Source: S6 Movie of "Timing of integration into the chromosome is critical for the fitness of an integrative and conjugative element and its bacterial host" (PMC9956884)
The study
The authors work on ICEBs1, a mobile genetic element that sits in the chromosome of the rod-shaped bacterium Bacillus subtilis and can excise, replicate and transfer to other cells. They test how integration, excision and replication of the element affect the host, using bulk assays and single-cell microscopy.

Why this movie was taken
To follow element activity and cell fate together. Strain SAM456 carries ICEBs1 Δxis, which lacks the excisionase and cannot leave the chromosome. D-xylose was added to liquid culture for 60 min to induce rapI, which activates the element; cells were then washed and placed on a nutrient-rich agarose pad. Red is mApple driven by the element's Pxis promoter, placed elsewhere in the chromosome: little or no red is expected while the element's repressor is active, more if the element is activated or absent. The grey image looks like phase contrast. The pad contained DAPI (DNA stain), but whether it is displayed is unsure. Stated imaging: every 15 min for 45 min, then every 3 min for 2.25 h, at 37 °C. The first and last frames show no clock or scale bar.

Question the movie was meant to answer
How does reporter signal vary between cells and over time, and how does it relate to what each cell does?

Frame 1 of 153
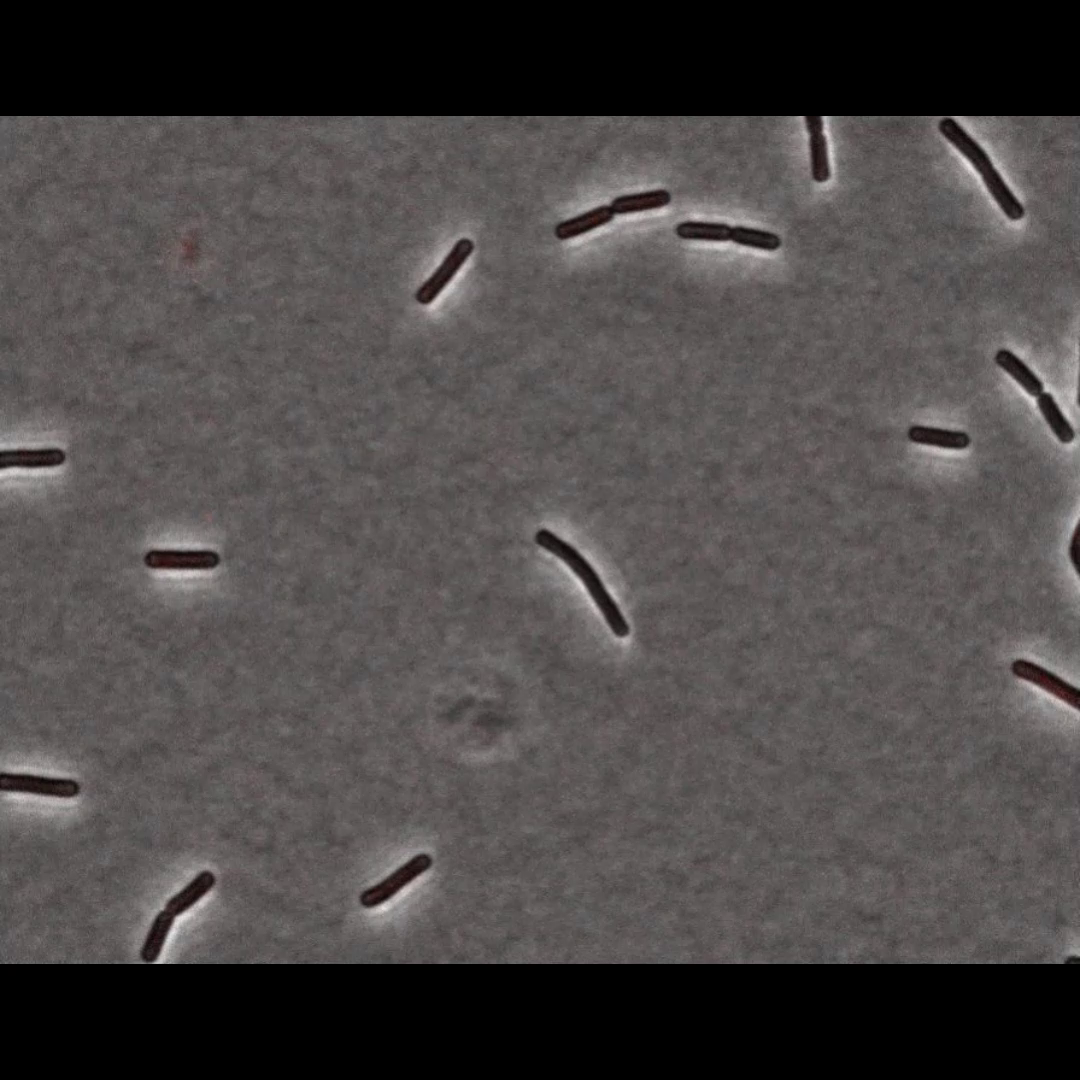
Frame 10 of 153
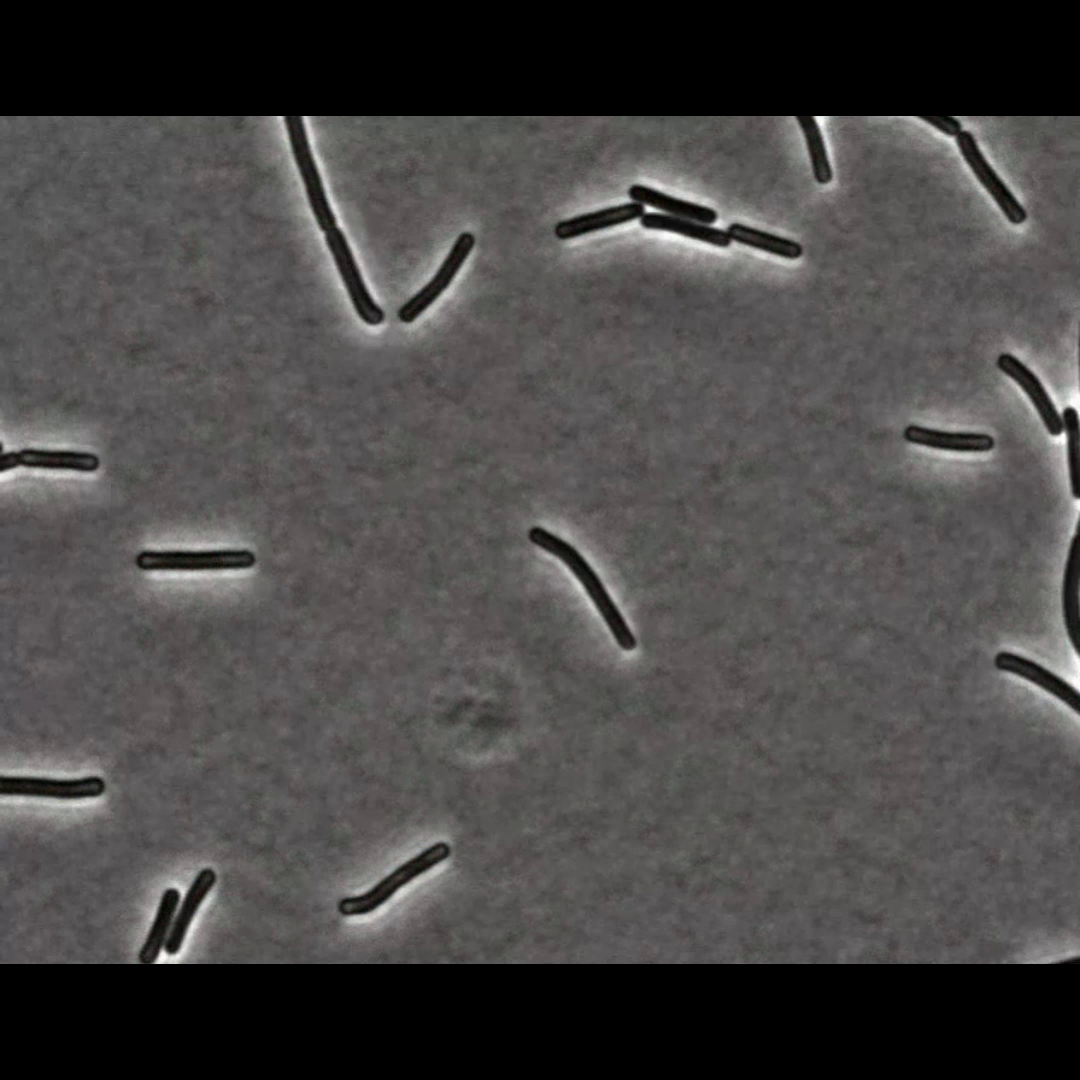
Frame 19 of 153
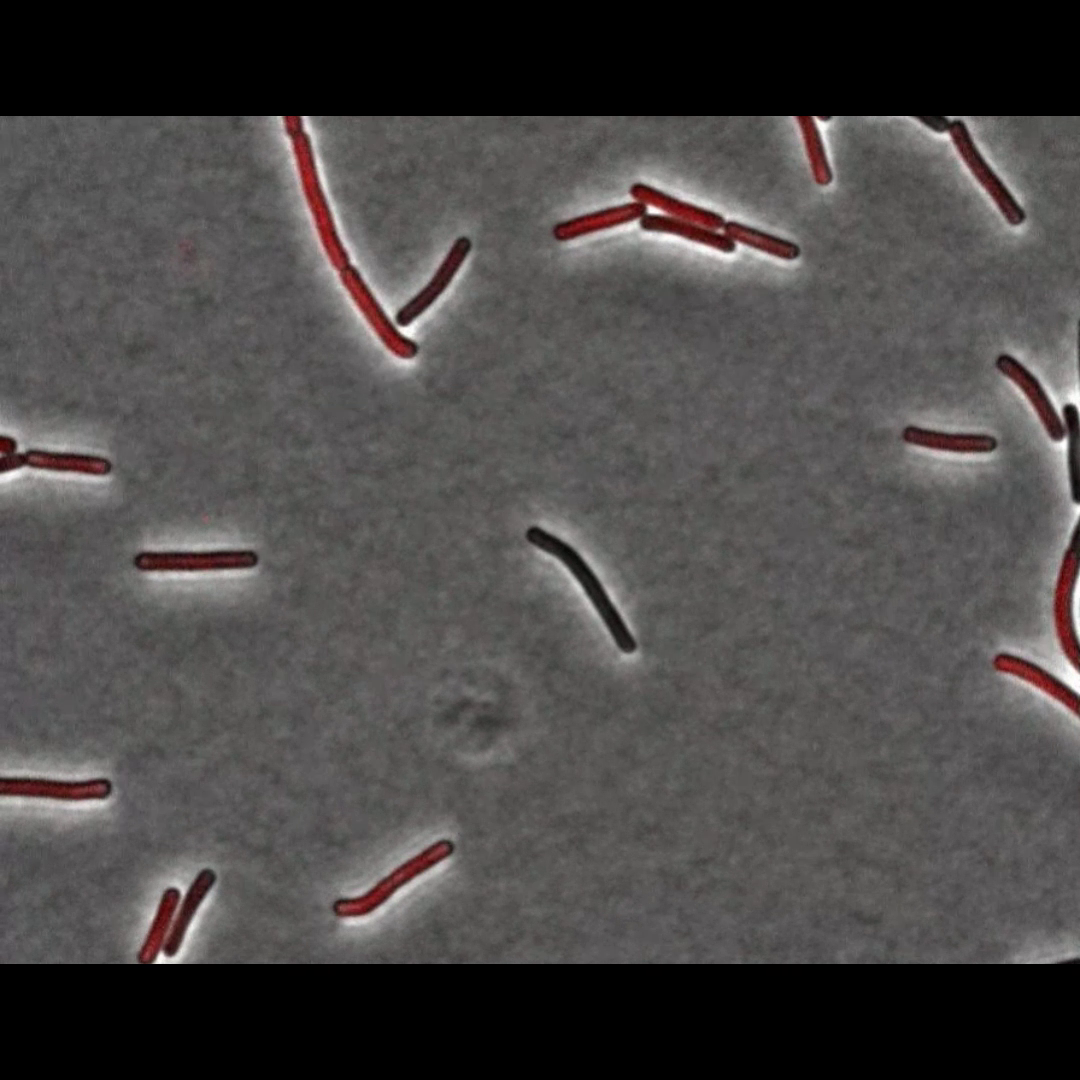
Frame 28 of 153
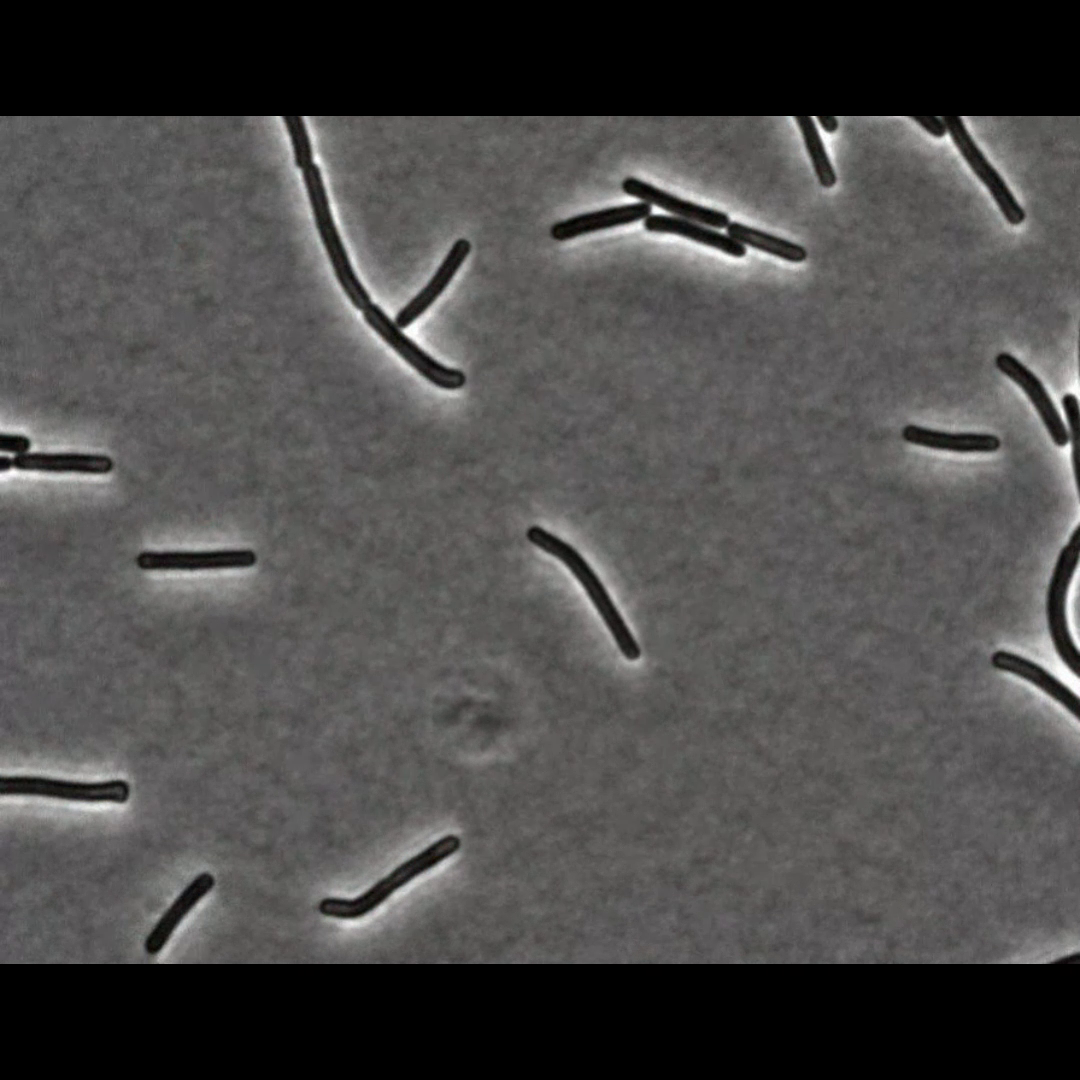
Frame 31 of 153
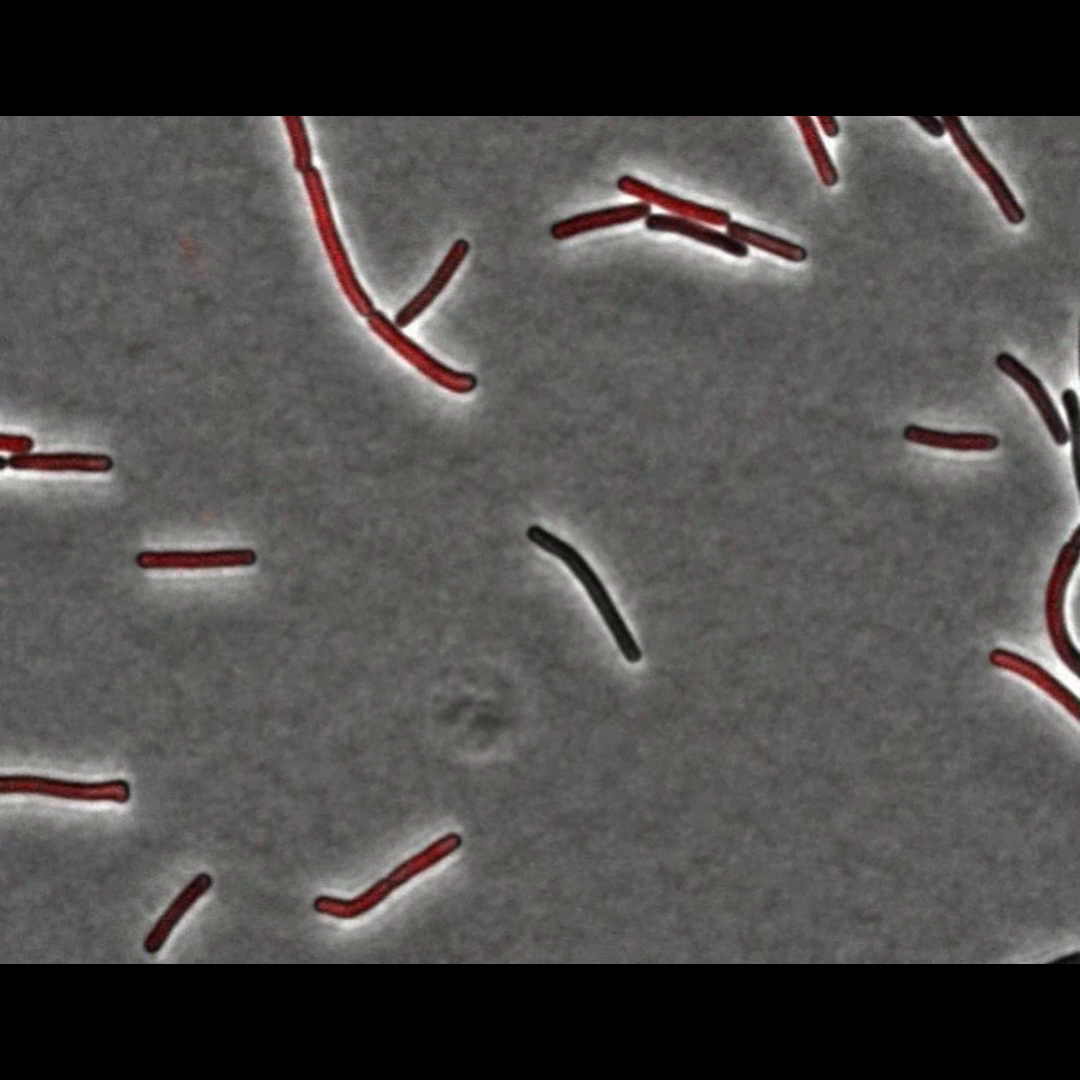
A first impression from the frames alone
The reporter-silent cell looks like a late-waking lag cell that escaped induction. Frames: the rod elongates only about 20% in the first 45 min, while reporter-positive neighbours gain half or more. It then speeds up stepwise. Rough length readings suggest a doubling time falling from hours to about an hour near frame 64, and to roughly 30-40 min after frame 103. It never shows mApple. Knowledge: xylose induction of rapI needs active transcription and translation, and a cell without ICEBs1 would lack ImmR and be bright, so silence means the repressor is working. Inference: low metabolic activity during the pulse may have blocked RapI production, so the cell survived by being slow at the right time, as persisters do. That reverses the simple reading that repression caused good growth. Only one lineage supports it.

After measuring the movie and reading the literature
Lone unactivated survivor starts growing unusually late
In one field where bacteria switch on a lethal mobile element and most then burst, the single cell that never switches it on is also the slowest clearly measurable cell to start growing on fresh medium, but with one such cell the movie cannot say whether being slow is what protected it.

Whether slowness protected this cell is untested. Growth during the xylose pulse was not filmed, no inducer or RapI readout exists, no other opened movie carries the reporter (0 of 5), and there is one silent lineage. Two weak proxies among six red objects gave no support: early growth against reporter (rho -0.6, p 0.21) and against time of loss (rho -0.43, p 0.40).

What is seen holds up. One bent rod stays dark for the element's reporter: at most about three grey levels above empty-area placebo at 15 min, and close to placebo from 30 min on, while others read 14-90 by 30-48 min. Over 45 min it gains 22% in area and 16% in length; four cleanly tracked red neighbours gain 38-56% and 39-58%. None of 13 reference cells across three movies is as slow, though strains and pads differ. Against this, five of seven edge-clipped red objects appear no faster over 30 min; clipping makes those lower bounds, so slow activated cells cannot be ruled out.

The cell then accelerates, with a near pause at 45-57 min, to a doubling time of about 31-35 min. Acceleration after transfer to rich medium is ordinary: S2 and S3 cells do it too. Only the delay stands out. Sustained acceleration starts near the time when neighbours begin to be lost, so a contribution from released nutrients is possible.

Silence most likely means that the element is present and repressed, because cells without it are far brighter (S5 Fig). S6 Fig shows this same chain at 3 h, and the authors call such cells unactivated and normally growing. They do not report late growth. Fig 4 and S4 Fig treat the damage in activated cells, not growth of unactivated ones.

My leading account is chance: a long lag in a cell that belonged to the expected unactivated minority (0.55). A shared cause has about 0.25. A specific version follows from the Methods, where arabinose is used to induce the xylose transporter: a cell poor in transporter would lack both its carbon source and the inducer. This is inference. Tests would be a transporter reporter with RapI and Pxis reporters before and during the pulse, uninduced cells on the same pad, and a sugar-independent RapI switch.

Nearest opened paper, on Tn916 (PMC9632896), already contrasts living unactivated with dying activated cells. What remains new is one late-starting survivor.

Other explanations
1) Chance conjunction of lag spread and ordinary incomplete activation (0.55). For: n = 1; paper gives activation in ~20-90% of cells; early Td in S2 spans 74-192 min (0-15); clipped red cells may be equally slow. Against: 0 of 13 reference cells as slow.
2) General low metabolism blocked RapI (0.1). For: slow start plus silence. Against: pulse not imaged; both proxies gave no support.
3) Sugar-uptake failure as common cause (0.15). Methods: arabinose was used to induce the xylose transporter. Little transporter would mean little arabinose (slow growth on glutamate) and little xylose (no RapI). Against: inference only; no readout, and no published bistability found in two searches.
4) Activated cells are stimulated and the silent one is normal (0.05). Against: excision-competent S3 cells, also induced, start fast and live; but no uninduced control movie exists, so not closed.
5) Nutrients from lysed neighbours drive the acceleration (0.05). For: after a near pause at 45-57 min, sustained acceleration begins at about 54-60 min, close to the first cell losses (about 63 min by eye, 69 min by footprint); effect known in E. coli (PMC13196028, abstract only). Against: rich pad; does not explain the slow start. My first draft said acceleration clearly preceded lysis; the measurements do not support that.
6) Mutant, damaged, DAPI- or light-slowed cell, local pad effect (0.1). Not excluded; denser imaging coincides with faster, not slower, growth.
Artefact of threshold, duplicated frames or red gaps: length, checks speak against it. An incorrect time base would alter rates but not the ranking within the field.

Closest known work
Nearest opened: PMC9632896 (Tn916; passages): unactivated cells divide and live (74 of 76, 66 of 66), activated ones mostly do not. Same contrast of fates in B. subtilis and E. faecalis; it does not claim that unactivated cells start late or that slowness protects.
PMC9956884 (source; opened): same cell, silence and survival; no delayed growth.
PMC3640066 (opened, passages): E. coli single-cell lag tied to stochastic sugar-operon expression; analogous to rival 3, no mobile element.
Abstract only: PMC8534289 (E. coli XylR and lag heterogeneity); PMC12626290 (Salmonella TisB lowers ATP and prevents prophage induction), nearest to 'low energy resists induction'; PMC13196028 (lysis speeds survivors).
Recalled and not available, so only a lead: Pearl et al. 2008 on persister E. coli and phage.
LEFT AS NEW: one unactivated ICEBs1 survivor with a late start; the link to protection is hypothesis.

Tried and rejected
Blinking red as biology: display alternates. Threshold artefact: length stable over four thresholds; area not robust at the strictest. Clear 'stepwise' acceleration: not seen, though there is a pause at 45-57 min. Element loss: argued against by S5 Fig. Graded growth-reporter and growth-loss-time relations: no support, 6 objects each. Claim that acceleration precedes lysis: withdrawn. S1 as lag control: unsuitable. S4/S5: affected crops only. Td after 150 min: clipped. Published AraE/xylose bistability: none found, weak evidence of absence.

